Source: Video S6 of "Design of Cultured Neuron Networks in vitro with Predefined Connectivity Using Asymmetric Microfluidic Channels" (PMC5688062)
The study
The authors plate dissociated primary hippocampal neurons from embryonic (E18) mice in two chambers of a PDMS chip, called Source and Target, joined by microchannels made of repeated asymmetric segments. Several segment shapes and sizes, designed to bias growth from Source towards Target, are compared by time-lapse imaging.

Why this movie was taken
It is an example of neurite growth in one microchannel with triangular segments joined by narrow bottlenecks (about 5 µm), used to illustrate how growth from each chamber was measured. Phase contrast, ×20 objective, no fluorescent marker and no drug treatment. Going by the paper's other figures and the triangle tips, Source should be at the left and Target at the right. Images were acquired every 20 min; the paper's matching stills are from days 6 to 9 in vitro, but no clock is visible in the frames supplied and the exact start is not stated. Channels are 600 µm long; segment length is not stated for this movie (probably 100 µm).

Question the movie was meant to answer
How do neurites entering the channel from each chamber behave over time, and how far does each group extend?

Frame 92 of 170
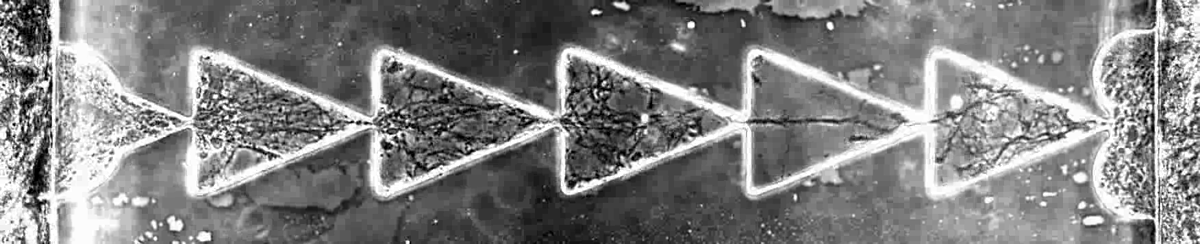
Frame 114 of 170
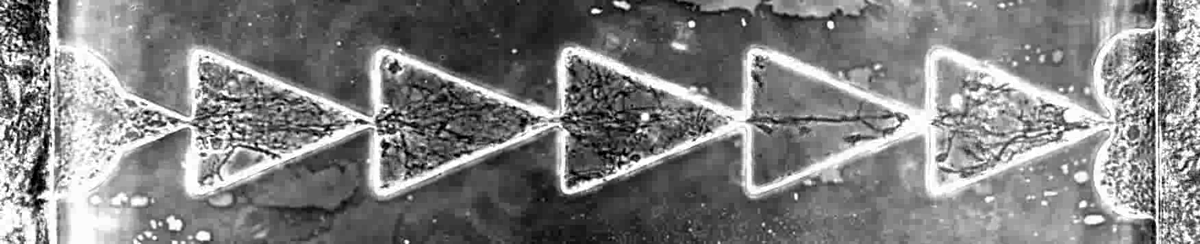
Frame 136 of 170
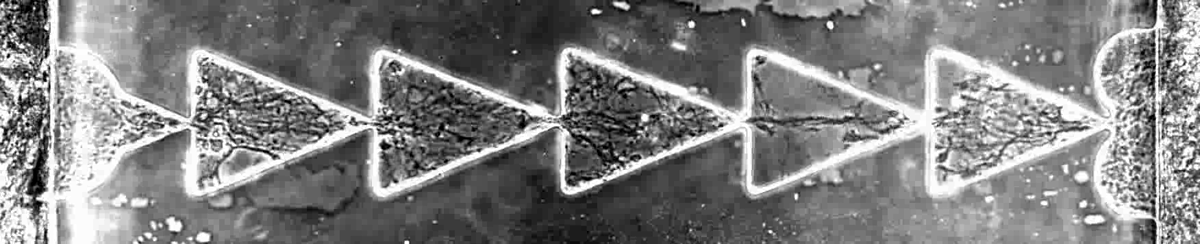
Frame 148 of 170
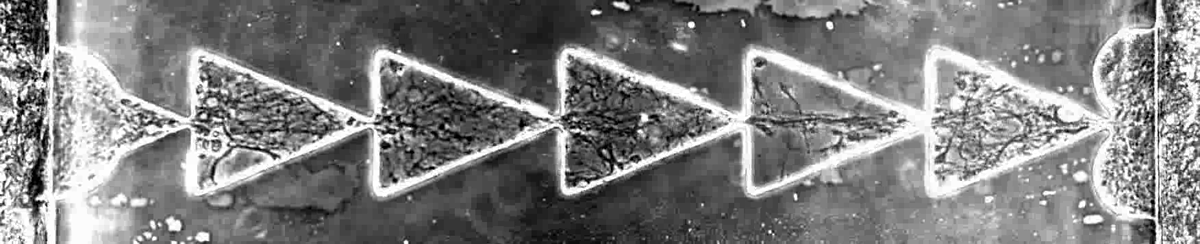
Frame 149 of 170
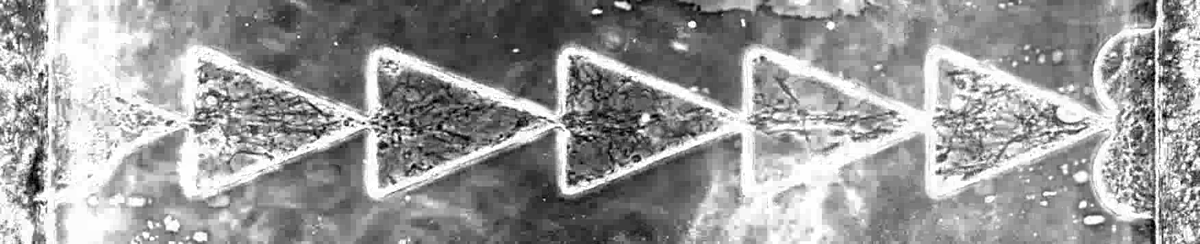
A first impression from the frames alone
A probable Target neurite stalls for many hours, then sprints against the bias and crosses the Source bundle without joining it. Seen: a blunt-ended process grows out of the far bottleneck along one wall, holds its place from about frames 95 to 141 while its end thickens, then lengthens by about 45 µm in roughly 1 h and emerges on the other side of the Source bundle. This is about twice the pioneer's speed on open floor (about 20 µm/h). Established: growth cones can pause, enlarge and then resume, and axons often fasciculate on contact. Inference: the pause may have stored microtubules or membrane, or ended when a cue arrived. Crossing instead of joining suggests that adhesion to these fibres was weaker than its forward drive, or that it is a different neurite type. The background predicts poor reverse growth but not a pause followed by a sprint.

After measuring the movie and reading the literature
Backward-growing neurite waits sixteen hours, then sprints
In one channel, a nerve fibre growing the "wrong way" sat almost still for about 16 hours while its end slowly thickened; then a tip from that spot grew about 45 µm in roughly an hour, turned sharply and cut across a bundle of opposing fibres instead of following it.

What could not be tested comes first. Without labels or faster imaging, this movie cannot prove which chamber the process came from, or that the tip that ran is the tip that waited. Everything below rests on one process in one channel.

The channel lets axons pass from Source to Target and hinders the return trip. One process nevertheless comes out of the Target-side bottleneck of the fourth triangle at frames 84-91 and then almost stops. From frame 91 to 139 its registered tip shifts by about 4 µm in 16 h. Small protrusions flicker, and dark area round the end grows by about a third. From frame 143 to 146 a tip continuous with that end covers about 45 µm, turns by about 100° and passes steeply through the Source bundle. It then slows to 16-21 µm/h, and the crossing shaft stays in place. The Source pioneer in this triangle averaged 18 µm/h.

The observation therefore holds, with limits. Sprint positions were read by eye because the tracker failed there. Step 144-145 may hide a missed frame, which would lower the mean to about 34 µm/h; the steps on either side still give 40-47 µm/h. The tip was already creeping before the sprint.

The interpretation is only partly supported. The authors mark this segment as Target growth in Fig. 2E, but the root lies beside a Source fibre, and Source axons could turn back. The idea of stored material finds no support: the thickened end did not shrink after the sprint. A later axon that used the stalled process as a track would explain the same pictures. Weak adhesion and neurite type are untested.

The paper shows the end point, and calls it growth "alongside" Source fibres, whereas this segment cuts across them. The stall, sprint and crossing are absent from its text, Discussion included, and Fig. 4B averages over pauses. Elsewhere, one of three separate channels examined has a weaker parallel: an S9 tip creeps and then crosses its segment, with one step of uncertain timing. None repeats the whole sequence.

Hippocampal axons are known to alternate growth and non-growth, usually for 1-3 h at about 20 µm/h, and large growth cones elsewhere pause and recover. What remains new is the length of this pause, the speed after it and the crossing, in one case. I judge it a clear new case of a known kind. Waiting times and later speeds over many two-colour channels would show whether it matters.

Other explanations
Probabilities overlap; they are not exclusive.

1. Source axon that passed the bottleneck and turned back, or a branch of the Source pioneer: about 20%. For: the root runs beside the Source fibre at x=880-905; the paper describes turns up to 180°. Against: dark material in the bottleneck from about f44 after the pioneer met Target neurites (by eye only); authors assign it to Target.

2. A follower axon that used the stalled process as a track, so the tip that ran is not the tip that waited: about 20%. For: the stalled end thickens, does not shrink after the sprint, and the running shaft is thinner. Against: the f143-144 extension is continuous with the stalled end. Not excluded.

3. Sprint largely made by missing frames: about 10%. For: tile jitter at 139-145 and lag-2 decorrelation at 144-145. Against: 143-144 and 145-146 look near normal and give 40-47 µm/h; the real break at 148-149 is obvious.

4. Hidden lengthening behind the wall halo during the stall: about 7%. For: a short spur near the wall at f126-136, and the halo hides a strip. Against: the extension is continuous with the visible end.

5. Two Source branches on opposite sides of the bundle: under 3%. Against: f144-148 show one tip with a trailing shaft.

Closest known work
PMC4061854 (opened, passages): nearest. Embryonic rat hippocampal axons in culture alternate growth and non-growth; about 20 µm/h in growth; phases typically 1-3 h. Same: pause and resumption. Differs: shorter pauses, no channel, no crossing. Left as new: one pause of about 16 h followed by up to about twice that speed, and a crossing, in one process.

PMC4870373 (opened, passages): Aplysia; large growth cones nearly stationary (under 2 µm/h), typically over 3 h in pause, and able to leave it. Same: large tip pauses. Differs: species, substrate, no comparable sprint.

PMC5478281 (abstract only): olfactory axon shafts zipper and unzip with tension. Differs: shafts, not a tip crossing an opposing bundle.

PMC5688062 (source, opened): shows this fibre as backward growth, without its time course.

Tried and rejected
Sprint as drift: rejected; drift at most 1.4 px vertically and 3.7 px horizontally, and registered, against steps of 24-29 px in f143-146. Low correlation in triangles 1-2 at 139-145: first looked like a time gap, but is mostly opposite sideways shifts of left and right tiles. Stall as stale compression: rejected by refresh frames. Automated tracking failed at f141-148 (reads about 848 while the tip is elsewhere). Bottleneck darkness: too noisy to date arrival. S9 step 53-54: not used as a speed. Five literature phrasings beyond the first gave no closer paper; searches match titles and abstracts only, so older classic work may be missed.

